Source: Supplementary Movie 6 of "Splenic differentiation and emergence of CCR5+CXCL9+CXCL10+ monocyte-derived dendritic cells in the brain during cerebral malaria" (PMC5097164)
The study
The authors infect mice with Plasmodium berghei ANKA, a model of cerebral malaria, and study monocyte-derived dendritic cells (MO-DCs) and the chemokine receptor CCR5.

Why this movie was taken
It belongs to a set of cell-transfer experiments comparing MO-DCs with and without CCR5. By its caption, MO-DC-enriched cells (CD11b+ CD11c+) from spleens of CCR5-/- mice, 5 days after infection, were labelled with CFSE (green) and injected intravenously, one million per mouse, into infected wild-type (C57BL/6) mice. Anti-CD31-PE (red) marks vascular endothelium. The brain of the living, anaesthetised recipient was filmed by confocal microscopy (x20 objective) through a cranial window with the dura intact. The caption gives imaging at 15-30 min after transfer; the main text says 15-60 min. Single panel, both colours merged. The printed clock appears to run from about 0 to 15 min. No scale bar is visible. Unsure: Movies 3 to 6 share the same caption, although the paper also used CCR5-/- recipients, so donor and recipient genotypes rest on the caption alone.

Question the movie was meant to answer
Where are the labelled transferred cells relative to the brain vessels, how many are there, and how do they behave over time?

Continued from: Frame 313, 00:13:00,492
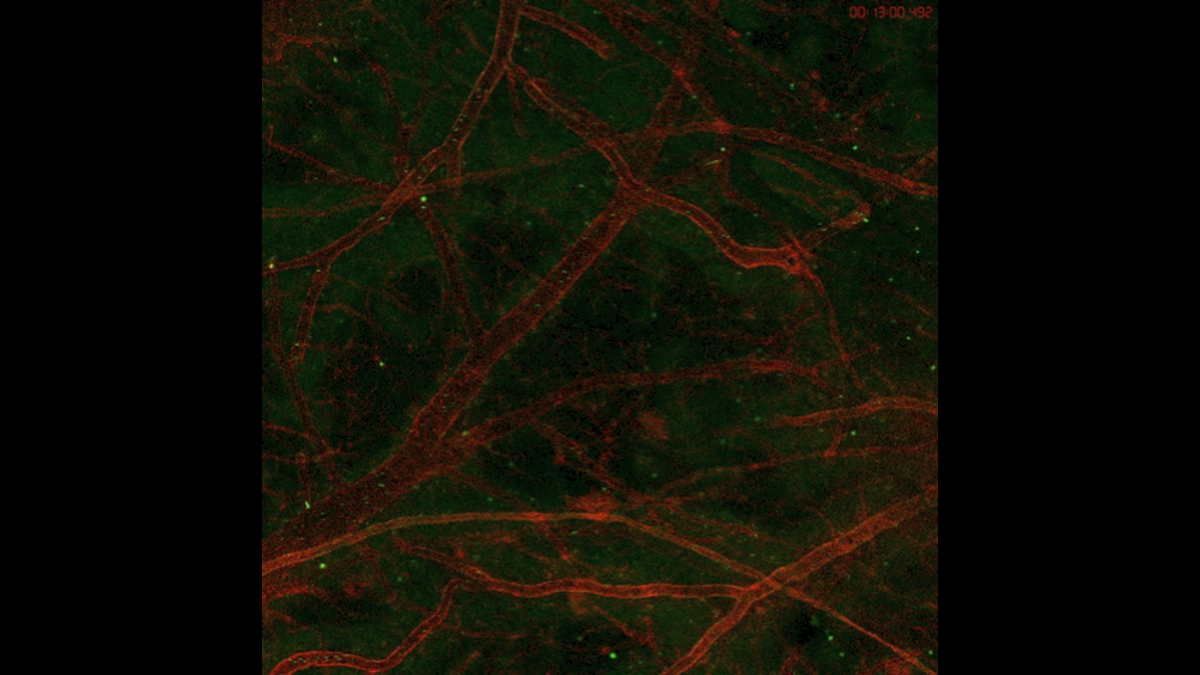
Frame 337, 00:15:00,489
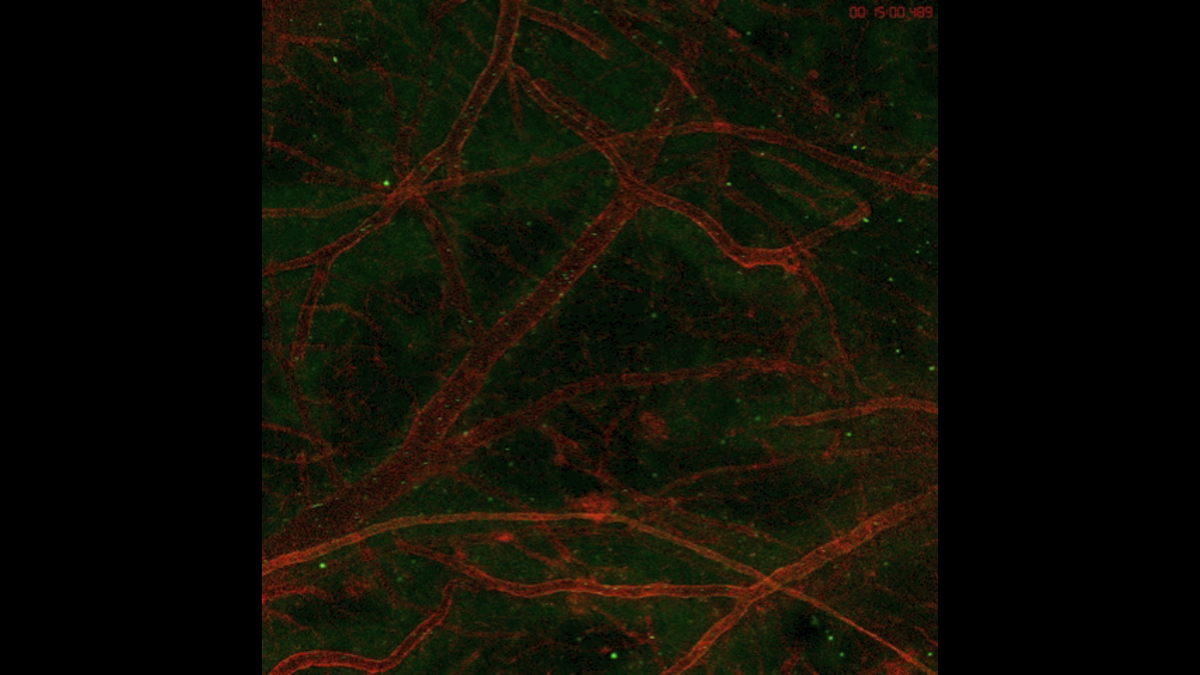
The CCR5-/- MO-DCs end the recording with a slightly larger held set, a few slowly moving cells, and others that pause and leave. The cell beside the trunk's lower end, the bright lower-field cell and the pair to its right do not move, so the lower-field cell has been held for about eleven minutes. The upper-left corner cell has now held for eight minutes and the one near the lower-right edge for five, so lasting stops are still made without CCR5.

At the upper-left crossing, a bright cell sits on the crossing at fourteen minutes and just beyond it at fifteen. If it is the same cell, it has advanced three to four cell diameters each minute since twelve, at constant brightness and nearly along one line. That paced movement favours crawling on endothelium inside a small vessel, as patrolling monocytes do elsewhere (PMC5742122), although serial replacement remains possible. The cell beside the lower-right side branch has drifted only about one diameter.

The bent cell at the trunk's edge and the cell left of the trunk are gone by fourteen minutes. A bright cell above the upper-right branch point lasts for only the fourteen-minute scan. Some cells there gain neighbours, and dashes in the trunk still show passage. These few lasting arrivals are not a clear general accumulation, and no exit is demonstrated. Without a CCR5-sufficient comparison, this movie cannot show how much CCR5 contributes.

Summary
In this infected brain, endothelium marked by anti-CD31 forms a pial network in which transferred CCR5-/- MO-DCs either travel with the blood or stop. Short CFSE dashes in the probable venular trunk persist to 15 min, mostly lying along the scan lines, as expected of cells swept quickly through the plane, so it stays perfused. Longer streaks in smaller vessels (4-6, 8, 9 and 12 min) fit cells in transit.

A few cells hold. Those beside the trunk's lower end, at the tributary's mouth and by the upper-right branching vessel remain from 1 to 15 min. The bright lower-field cell makes two steps of about five cell diameters between 2 and 4 min, then stays about eleven minutes. Two cells appear abruptly and stay to the end, in the upper-left corner from 7 min and near the lower-right edge from 10 min. Others stop only briefly, for example two neighbours of the trunk-end cell seen at 5 min and gone at 6, and three cells near the trunk at 10 min and gone at 11. Integrins binding ICAM-1 or VCAM-1 could hold cells without CCR5, and in this model LFA-1 blockade prevented leukocyte adhesion (PMC3486917), but capillary lodging would look alike. Two apparent cells move slowly and reverse, one at a lower-right side branch and one around the upper-left crossing.

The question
The movie answers partly. Labelled cells appear in flow within vessels, at or near vessel edges, and as compact spots between large vessels, probably often in unresolved capillaries. Visible spots rise from about 16 at 1 min to about 44 at 15 min, but cells held throughout also brighten by roughly 40%, so the focal plane is moving toward many of them. After allowing for that brightening, the rise is about 16 to 25, and spots keeping their place between scans rise from about 8 to 12. Individual lasting stops are therefore shown, while a general accumulation is at most modest. One focal plane cannot show whether any cell left the blood.

The companion movies do not settle CCR5's contribution. Both movies with wild-type donor cells (Movies 1 and 2) show about 220 to 360 spots by the same count, far more than here. Yet Movie 3, titled with the same CCR5 KO donors, shows about 240 to 330. Movies 4 and 5 are the same recording, with about 20 to 33. Field choice, focus, background and labelling therefore vary too much between these movies to read a CCR5 effect from them alone.

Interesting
1. The longest-held cells mostly lie outside the large trunk, between resolved vessels. This could mean capillary trapping rather than venular adhesion. Moderately sure of the position, unsure of the cause. Test with z-stacks, a plasma dextran to fill capillaries, inert cell-sized beads, and LFA-1 or VLA-4 blockade.

2. Two apparent cells move to and fro along short paths. One passes to one side of a lower-right side branch by 3 to 4 min, rests, lies over the branch at 8 and beyond it at 11, in steps of two or three diameters. The other, from 10 to 15 min, steps three to six diameters a minute along nearly one line through the upper-left crossing, reversing twice and keeping its brightness. This could be patrolling-type crawling without CCR5; patrolling monocytes elsewhere make hairpin turns and depend on LFA-1 (PMC5742122). Moderate confidence, because replacement is possible at one scan per minute and no scale bar allows speeds to be compared. Test with scans every few seconds, z-stacks, and LFA-1 blockade.

3. CD31 detail shifts gradually, held cells brighten, and the upper-right branch loses its outer segment between 5 and 9 min, while the field stays fixed sideways. Probably focal drift, but swelling of the infected brain could contribute. Low confidence. Test with repeated z-stacks, fixed reference beads, uninfected controls and brain-water measurements.

